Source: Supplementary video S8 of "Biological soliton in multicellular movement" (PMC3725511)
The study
The authors work with the cellular slime mould Dictyostelium discoideum. Starved wild-type amoebae gather by chemotaxis to the secreted attractant cAMP and build a multicellular body. The authors isolated mutants, KI-5 and KI-10, that lack chemotaxis and do not aggregate in this way. They film the multicellular structures that these mutants form when starved, and ask how the cells in them behave.

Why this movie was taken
It is a high-magnification view of cell movement in such a structure, with starved cells under an agar overlay. The strain is KI-5 according to the text; the movie's caption does not repeat it. There is a single greyscale transmitted-light panel, apparently phase contrast, with no fluorescent marker. The recording covers 60 min, compressed to 72 s; with 360 frames this is about 10 s per frame. No clock, scale bar or labels are visible in the frames supplied, and the pixel size is not given.

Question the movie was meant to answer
How do individual cells move in and around the multicellular structure, and how do cells come to be part of it or not?

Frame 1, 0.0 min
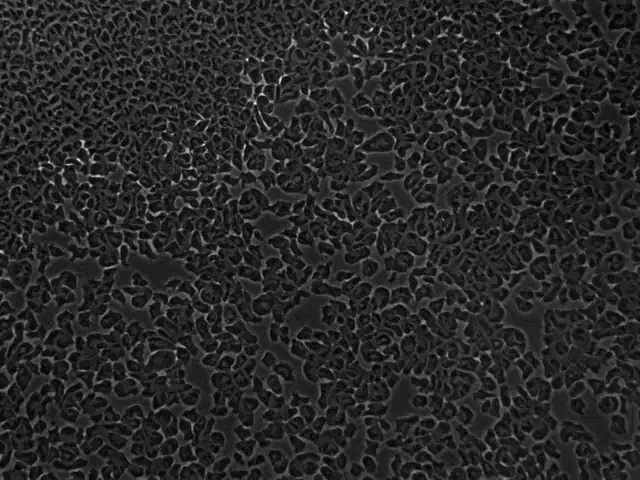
Starved Dictyostelium amoebae are packed here into two neighbouring states: a crowded mass, and a looser sheet that still has bare substrate between its cells. In wild type, starving cells relay pulses of secreted cAMP, crawl up the gradient by extending actin-rich pseudopods at the front and contracting myosin II at the rear, and then stick together as streams and mounds. KI-5 lacks that chemotaxis, so any collective order must come from something else. Cell-cell contact, with adhesion and one cell guiding the next, is the obvious candidate, but one frame cannot test it.

In the crowded region toward the upper left, cells show small, closely abutting outlines with almost no open space, so they are probably taller and less spread than their neighbours, though overlap could look similar. Outside it, many cells look broader and irregular, touching in clusters around cell-free gaps. The border is a ragged transition a few cells deep, where bright phase halos between cells suggest steep, thick cell edges or loosened contacts. No streams converge on a centre, as expected without chemotaxis.

The crowded region is probably part of the multicellular structure. Whether its border advances, and whether cells join, leave or pass through it, needs the coming frames.

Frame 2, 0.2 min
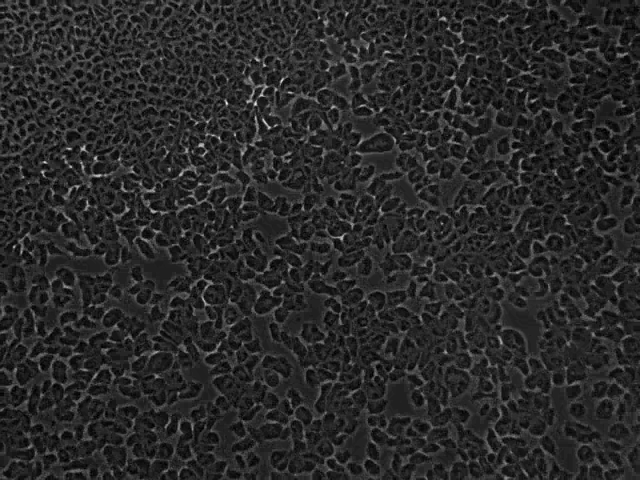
The amoebae of the crowded mass are already crawling together, while the tissue-scale arrangement still looks unchanged. In about 10 s the packed cells shift as a body by roughly a third of a packed-cell width toward the loose sheet. The sheet cells show no comparable common shift, so this is cell movement and not the field drifting. The ragged border and the main cell-free gaps stay recognisable, because the step is small.

In the sheet the cells mainly remodel their edges. Along the long gap below the mass, neighbours change shape and encroach on parts of the bare substrate, and a cell lying in the gap goes from angular to rounder without leaving its spot. The bright halos at the border also rearrange, as expected if cell edges there are thinning, thickening or briefly losing contact.

This pace fits ordinary actin-driven protrusion and myosin II-based retraction, so loss of chemotaxis has not removed basic motility. A shared heading inside the mass, next to a sheet without one, points to a local cue passed between neighbours. Whether single cells join or leave the mass remains unresolved.

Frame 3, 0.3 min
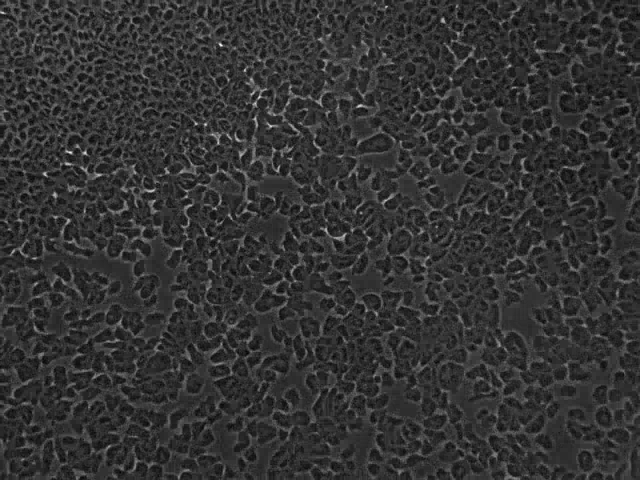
The cells of the loose sheet are exchanging neighbours, so its bare spaces are temporary. Below the mass, cells now occupy the right end of the long gap, while other cells have drawn apart, opening arms of bare substrate toward the mass and away from it. Inside the gap, the separate amoebae have come closer together. Elsewhere in the sheet one gap has largely filled and others have opened, so cells are redistributing without a clear common heading. The packed cells, by contrast, take another small step together toward the sheet, while a large cell in the sheet and the mass's ragged border barely shift.

Protrusion into open space plus rear retraction and loosening of weak contacts probably drives the sheet's rearrangement. Some edges there have shifted by roughly a cell width, more than crawling alone should give in 10 s: in other work these mutant cells average 0.3 to 0.4 µm per second (PMC7213982), under half a cell length in that time. Spreading, retraction and overlap probably make up the rest. No cell can be followed into or out of the mass.

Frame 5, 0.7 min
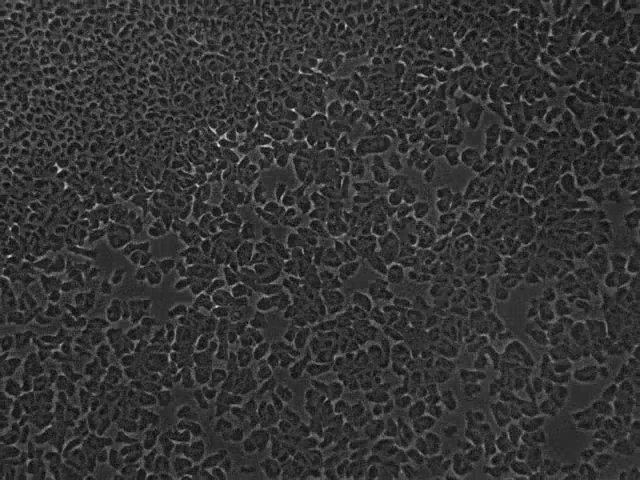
The crowded mass is gaining ground on the sheet, and its cells are carrying it there. The packed amoebae move together toward the sheet at about two packed-cell widths per minute, with nearly one heading throughout the packed corner. Near its leading corner, broad amoebae that had bright spaces between them have been replaced by small, abutting outlines, and the haloed border lies a cell or two further into the sheet. Below the mass, cells have also filled much of the long gap's left arm. The large sheet cell stays almost in place, which argues against whole-field drift, while the bare spaces on either side of it largely fill.

The advance is therefore not just sheet cells rounding up where they stand: a migrating group is pushing outward, perhaps with contact helping neighbours follow one another. Sheet cells may still be joining at the border, in which case the border should outrun the cells; the interval is too short to tell. Gaps farther away persist, and one widens, so the sheet is not simply closing everywhere.

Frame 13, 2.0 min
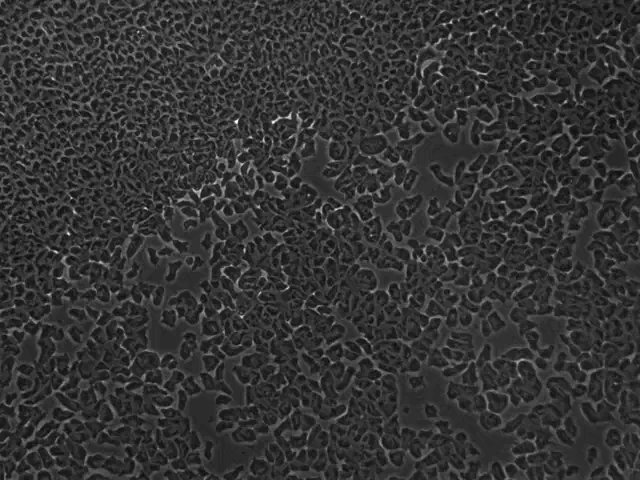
The crowded mass is clearly invading the sheet, and its border now moves faster than its cells. The haloed edge advances about four packed-cell widths, at roughly three per minute, while the packed amoebae behind it travel together at about two per minute. Closely packed, small-outlined cells occupy ground held by broad, loosely touching amoebae. The large sheet cell stays put while the front closes on it, again ruling out field drift.

Sheet cells directly ahead do not pack in advance: bare spaces beside the large cell have reopened, and others have widened farther out, leaving some amoebae isolated. Gap closure there was therefore transient, not a step toward joining. The change to small outlines happens close to the border, which suggests that contact with the mass triggers it, probably through adhesion and crowding.

A border that outruns its own cells implies that sheet cells are being added to the mass as it reaches them. In other work on this mutant, bands likewise travel faster than the cells inside them, and marked cells enter at the front (PMC7213982). No single cell is followed across the border here, so individual fates stay open.

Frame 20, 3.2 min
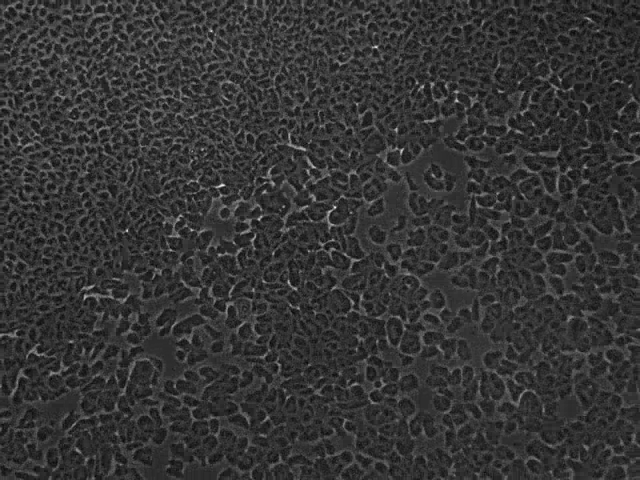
The crowded mass keeps rolling over the sheet, by a further two to four cell widths along most of its border and fairly steadily rather than in a jump. A small round cell in the gap ahead of it holds its spot for most of the interval, while the front closes in until that cell can no longer be picked out. The substrate-level landmark is therefore still and the front moves past it. The long gap near this cell shrinks to a remnant as packed cells fill it.

The packed cells continue outward together with closely aligned headings, so they do much of this filling, while the border still outpaces them and sheet cells probably add to it. Alignment appears over the same few cell widths as the packing: well ahead of the border the sheet cells have no common heading, and right behind it nearly all cells move the band's way. Several large gaps well ahead have also narrowed, yet the amoebae there stay broad. Crowding alone may therefore not produce the small, tight outlines; contact with the mass remains the likelier trigger, though not proven. Whether overtaken cells stay in the mass remains unresolved.

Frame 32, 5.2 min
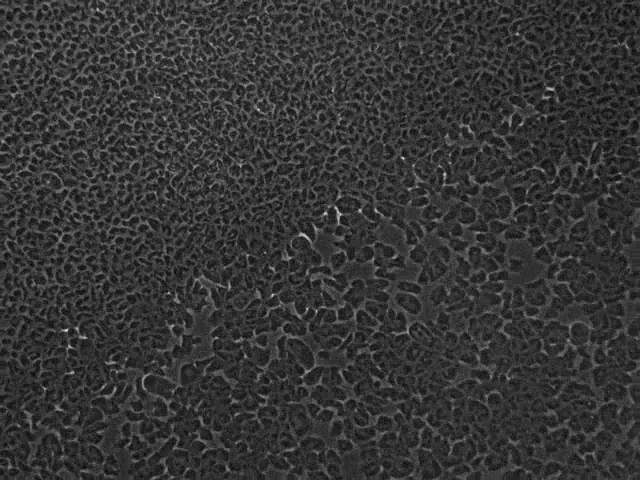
The mass keeps advancing as a coherent front, taking in about six more packed-cell widths of the sheet, whereas the cells within it travel only about four. The remnant of the long gap vanishes within about half a minute, and the large sheet cell followed earlier is no longer identifiable as packed cells occupy its area.

Midway along the front, broad cells become ringed by bright halos as the edge reaches them, then lose their distinct outlines within tens of seconds. This supports a change upon contact, probably through retraction, adhesion and squeezing, though burial under or between packed cells could look the same.

Cells just ahead still do not thin out or stream toward the mass in an orderly way: gaps close in places, while new ones open right against the border. The packed cells behind stay continuous, so the front is not advancing by visibly thinning its rear. At about three cell widths per minute the border moves half again as fast as the cells behind it. Outward migration alone cannot account for that, so recruitment of sheet cells must supply the difference while density holds.

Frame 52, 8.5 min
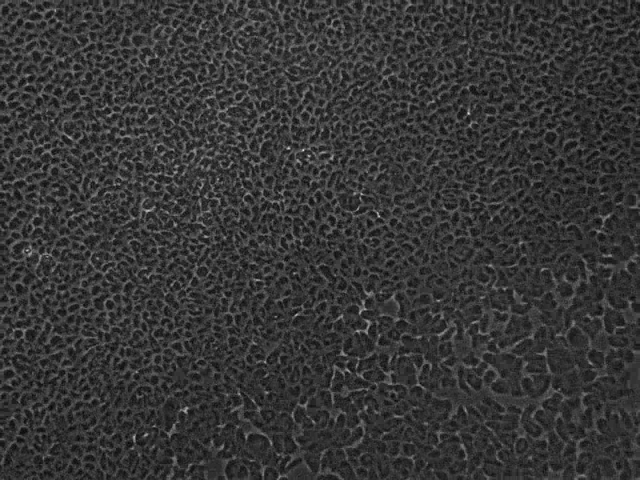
The packed amoebae keep pressing outward in one direction, and their border crosses roughly another ten packed-cell widths of the sheet, still at about three per minute. Throughout the mass the cells crawl the same way, toward the sheet, at about two widths per minute, with little scatter in heading. No stretch of ground they have taken reverts to broad, gap-separated cells, so the collective movement is persistent even though the strain lacks chemotaxis to cAMP. Polarity passed between neighbours by contact could provide this: in other work, two such cells that collide often travel on nose to tail, and a mutant lacking the adhesion protein TgrB1 rarely does so and forms no bands (PMC7213982).

Ahead, gaps keep opening and closing without any shared orientation toward the mass. The last large gap at the middle of the border shrinks to a small remnant within about half a minute as crowded cells reach it, so local filling is faster than the front's average pace. Sheet cells around it probably spread or get pushed in as well.

The cells behind remain continuously packed, and no trailing edge has entered the field. With sheet cells being recruited, the mass should grow unless others drop out at its rear, which this view cannot yet show.

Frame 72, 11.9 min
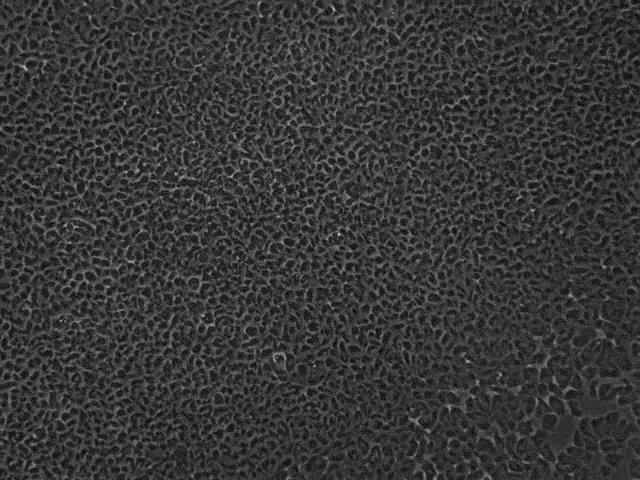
The packed amoebae travel outward as one body while their border runs ahead of them. Over this interval cells deep in the mass cover about six or seven packed-cell widths, roughly perpendicular to the front; a distinctive cell or pair with a bright inclusion can probably be followed over much of that distance. The border covers about ten, confining the loose sheet to one corner. The lead over the cells is consistent from interval to interval, so recruitment at the edge adds to migration.

Followed along the direction of travel, sheet cells that had been wandering, some of them toward the mass, take up the mass's heading as the border reaches them. That is how cells appear to join: they turn and fall in, within a few cell widths.

One spot inside the mass does not flow. A few cells there stay nearly fixed to the substrate, and those around them move at about a third of the usual speed while the rest streams by. They may be immotile, more firmly attached, or held by an uneven place under the agar. Packing is therefore not enough to make a cell travel. Sheet cells still keep large, shifting gaps just ahead of the front, so packing remains tied to its arrival.

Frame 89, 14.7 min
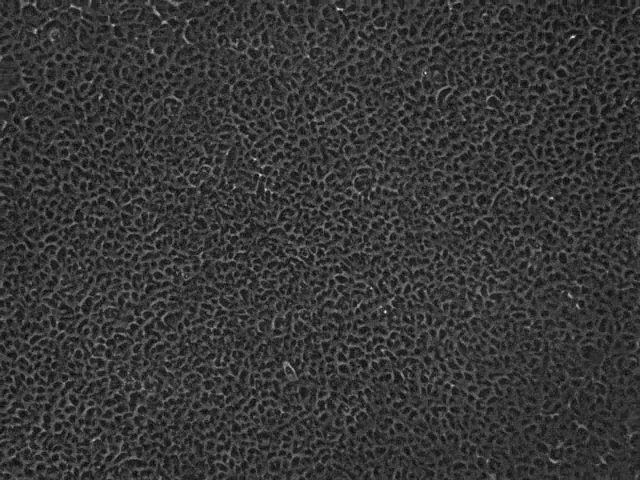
The packed amoebae keep migrating toward the sheet and close its last large gaps, leaving only haloed cells in the far corner. Inside the mass, a granular cell cluster can probably be followed for about five or six packed-cell widths in the same direction, which is the general speed of the packed cells and about two thirds of the front's. A bright-rimmed body behind the front, by contrast, moves only one to two cell widths while packed cells stream past, pressed around it. That near-stationary neighbour rules out field drift. It also shows that being surrounded by moving cells is not enough to be carried along. It may be a poorly polarised or weakly adhesive cell, something anchored to the substrate, or not a living amoeba.

On the side opposite the front, broader cells with bright spaces now appear and spread inward. This may be the approaching rear, where cells loosen contacts and are left behind, so the mass could be a travelling band rather than an ever-growing one. It could also be a local loosening, since no bare substrate has clearly opened there yet.

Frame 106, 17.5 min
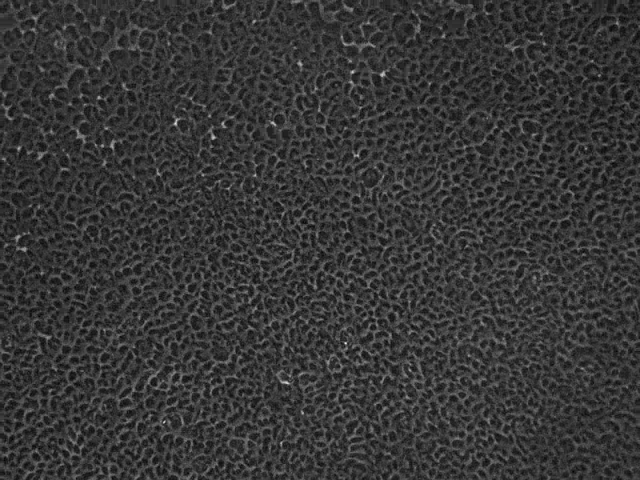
The packed amoebae now show a rear as well as a front, so the structure looks increasingly like a travelling band. Loosening begins in the corner opposite the front and works inward by roughly six to eight packed-cell widths, close to the front's earlier pace, then appears along much of that side. There the cells become broader and rounder with bright junctions, and small smooth spaces open between them, probably bare substrate. The last haloed sheet cells at the far corner have meanwhile been replaced by packed ones, so the front has essentially left the view.

This rear is graded and patchy, unlike the sharp, haloed front. Packing is lost before direction is: the loosened cells still move mostly the band's way, with more scatter than those in the core. Contacts probably weaken first, so that cells spread and fall back through the group while keeping their heading, though no cell can be followed out. The bright-rimmed body remains nearly in place, its outline becoming less distinct, and packed cells pass it by; being surrounded still does not guarantee being carried.

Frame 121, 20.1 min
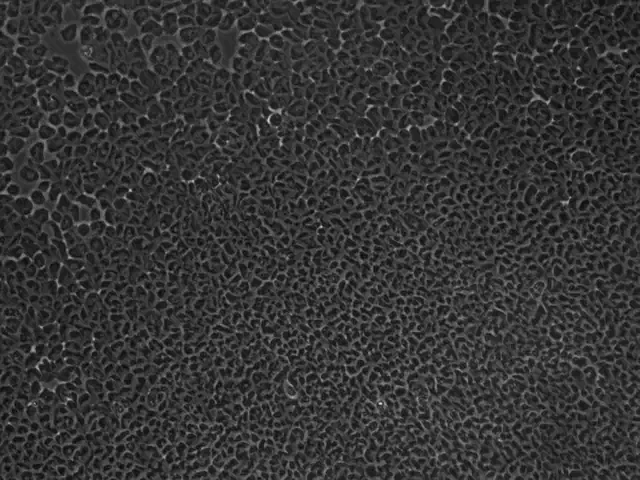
The rear of the travelling band is now passing through, and amoebae behind it spread onto newly bare substrate. In the corner opposite the front, cells that were merely loosened now look broad and flat, some with internal structure visible, around clearly open gaps. This settles my earlier doubt over whether bare ground opens there. Loosening extends perhaps six to eight packed-cell widths further into the band, patchily, with individual gaps opening and closing.

Deep inside, a cell with a bright inclusion can probably be followed five or six packed-cell widths in the band's direction, and the whole interior still moves with one heading. The loosened cells also go on moving mostly that way at about the same speed, so they have not yet lost polarity. The bright-rimmed body nearby shifts only about one width. A granular cell in the loosened zone also lags, moving two or three widths at most, and ends beside a gap. It is the best candidate so far for a cell left behind, though it may be unhealthy. Weakened contact, rather than loss of direction, probably opens the rear; stretching of the band may add to the gaps.

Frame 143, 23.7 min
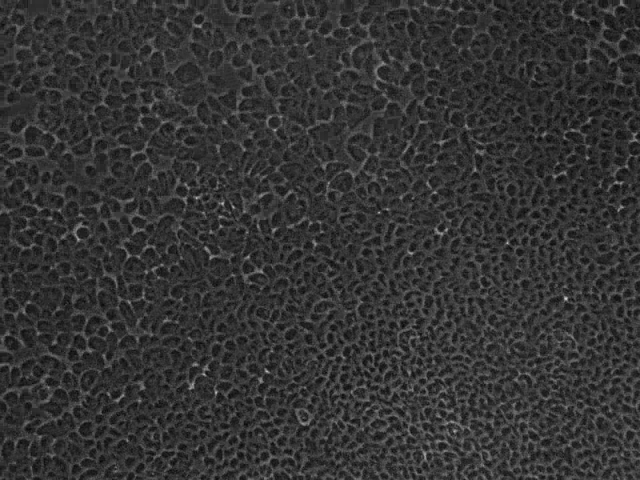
The amoebae in the loosened rear are still travelling with the band, so loosening does not by itself mean dropping out. The granular cell that I called the best candidate for being left behind advances by about eight packed-cell widths in the band's direction, which overturns that reading. Deeper in, the cell with the bright inclusion moves the same way. The rear edge of tight packing moves faster than either, about twelve widths in this interval. Cells are therefore being shed from the packed core into the loose tail even though they keep crawling after it.

Their heading is also turning. In the core and along one side of the loosened zone, cells that had moved straight across the front's line now swing by some 20 to 30 degrees, still in step with their neighbours. A collective turn like this suggests direction is passed between cells rather than read from a fixed gradient.

Better candidates for non-participants are two round, bright-rimmed cells in the loosened zone. Both stay almost in place while neighbours rearrange around them, which also rules out field drift. They probably lack polarity or firm adhesion, but I cannot tell whether they left the band or were never recruited. Larger gaps open and partly refill within a minute or so.

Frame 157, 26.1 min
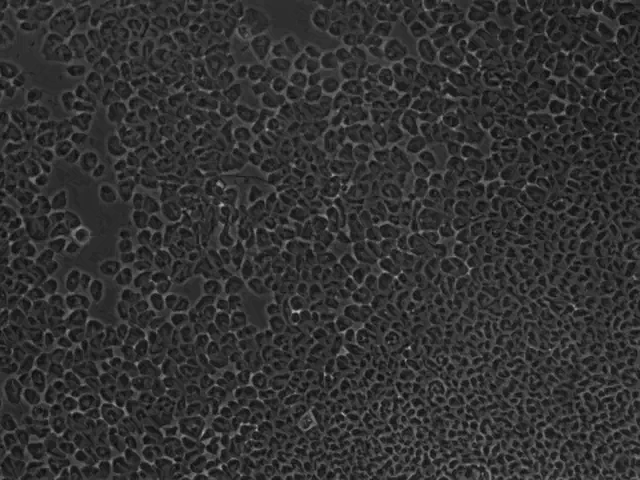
The amoebae at the band's rear are now separating faster than neighbours fill in behind them. Bare spaces appear at about 24.5 min, then widen and join into a long, branched opening that lasts to the end of the interval, unlike the earlier gaps that refilled. Other amoebae remain in clusters behind it, so the rear breaks into loosely connected groups rather than ending at a clean edge. Weakening adhesion between cells that keep crawling probably lets the groups part.

One round, bright-rimmed cell stays put as its neighbours clear from one side, leaving it beside open substrate. This is good evidence that moving cells can pass a cell by, though not that it ever belonged to the band. A granular cell in the loosened zone travels about five or six broad-cell widths but turns across the band's first course. Many of its neighbours are turning to the same side, though less sharply, and still move largely in step, so this is mainly a change of shared direction, not its loss. The stationary bright-rimmed object deeper in the band now looks faceted; I treated it as a passed-by cell, but it may not be a living amoeba.

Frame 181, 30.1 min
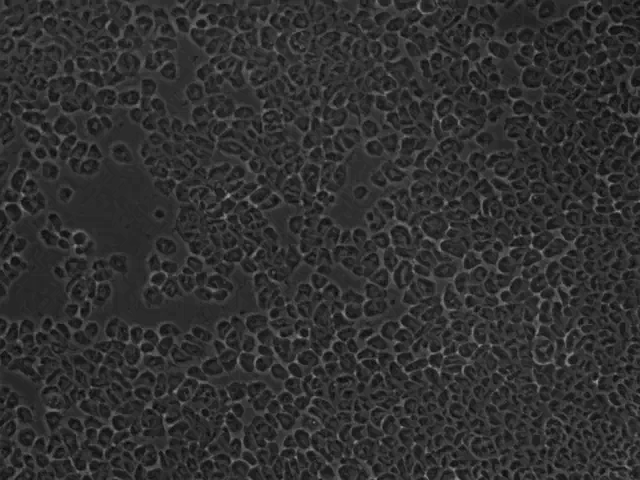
The band's packed core keeps moving on, leaving a sheet that tears in some places and heals in others. Small, tight outlines retreat toward the corner on the departed front's side by perhaps eleven packed-cell widths, at nearly three per minute. Broad amoebae with bright junctions replace them, so the rear edge roughly keeps pace with the earlier front, as expected for a travelling band.

The cells do not all stop being directed when they loosen. Nearest the core, broad amoebae still move together at the band's speed, on a heading that has turned by some 50 degrees or more from the band's first course. Farther back, around the openings, movement is slower and headings scatter. Shared direction therefore fades with distance behind the core, later than packing does.

The opening beside the stationary round cell roughly doubles in width and gains a side arm late in the interval, with a few isolated amoebae inside. Gaps further toward the rear and along one side refill, however, so separation outpaces filling only locally. Neighbours leave the round cell and others later touch it, yet it never moves; contact alone evidently does not recruit it. The faceted object also stays fixed as cells pass, making debris or a crystal likelier than a bypassed amoeba.

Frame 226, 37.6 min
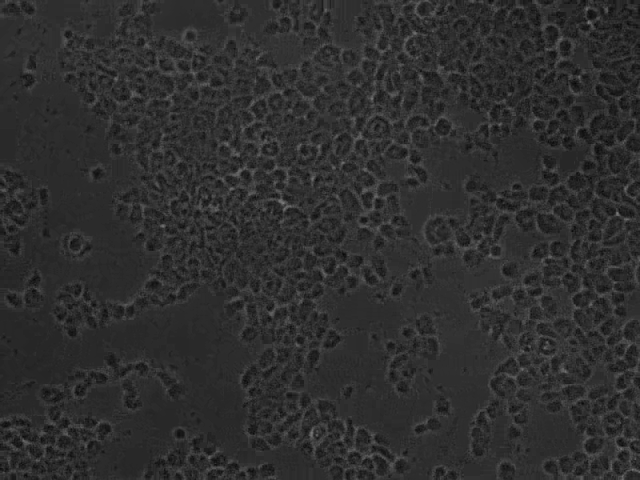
The band's trailing sheet is now breaking up, and its packed core has largely left the view. Bare spaces that used to heal locally persist and join into broad openings along the rear, then cut through to cells on the departed front's side from about 33 min. An upper gap still partly refills, so motility continues. The shared heading dies out over these minutes, last of all on the side where the core left: cells there still stream together until about 35 min, then slow and scatter by 37 min.

The remaining amoebae do not scatter singly. They hold together in clumps, one-cell-wide chains across bare ground, and a large island with small, tight outlines. Adhesion therefore outlasts direction; cells pulling apart under contractile tension would leave such cords. The island is not a piece of the band that stopped at random. It gathers around the same spot where packed cells hardly moved while the band streamed past, so immotile, firmly attached cells or an uneven substrate there probably anchor it.

The round bright-rimmed cell remains in place, now almost alone, as does a ring-like cell nearer the departed front: more evidence of non-participation, though not of dropping out.

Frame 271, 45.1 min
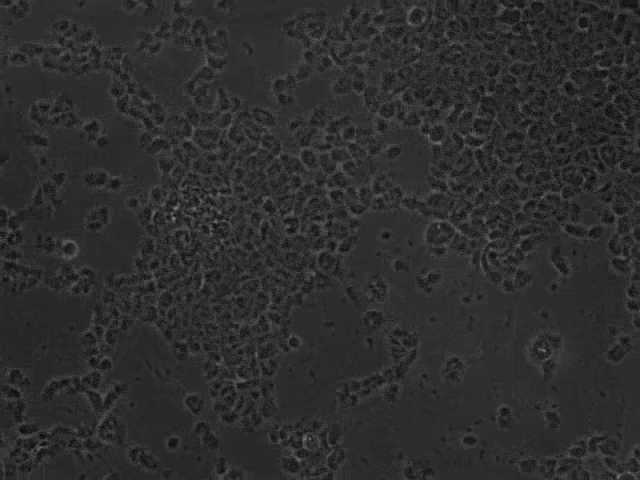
The amoebae have sorted into two compact groups partly separated by cleared ground, so breakup has given way to local regathering. Opposite the long-lived island, sheet cells draw closer together, and from about 40 min their border creeps over perhaps four or five cell widths of gapped sheet. That is only about a third of the first front's pace, and the cells inside have no common heading. This packing therefore looks like local gathering by cohesion rather than a second travelling band. Below it the sheet empties over the same minutes, and its cells may supply the packing, though none can be tracked.

The island loses its upper arm by about 41 min and stays on the same ground, where its small knot of tight, bright-edged cells remains fixed, so cohesion persists there without travel. Loose cells still bridge the two groups at times. Cords between groups form and break within minutes, as expected for adhesive cells pulling against one another.

A large ring-like cell stays put while packed cells surround it. A cord also reaches the round bright-rimmed cell and later leaves it in place: contact again fails to recruit.

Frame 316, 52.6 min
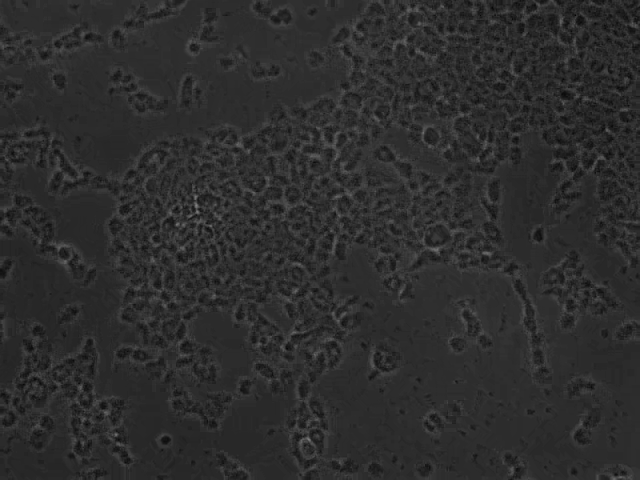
The two compact groups fuse, so the separation I described at 45.1 min was only a passing state. The island first draws in its lower tail and rounds up while a nearly cell-free corridor opens toward the other group (about 46.5 to 48 min). Chains then cross the corridor, and from about 50 min packed cells fill it into a broad bridge. Contractile pull followed by crawling and adhesion at new contacts would explain this order, though the direction of individual cells is not visible.

Regrouping is not uniformly inward. Loose cells beneath the island gather into a clump, link to it around 49 to 50 min, then lie apart from it across bare ground. A single-file chain also extends from the bridge late on, perhaps followers held by end-to-end contact, or a stretched remnant.

The large ring-like cell is nearly abandoned in the corridor, then enclosed again, without moving. The round bright-rimmed cell is likewise touched, freed and touched again: surrounding cells come and go, but contact does not mobilise either cell.

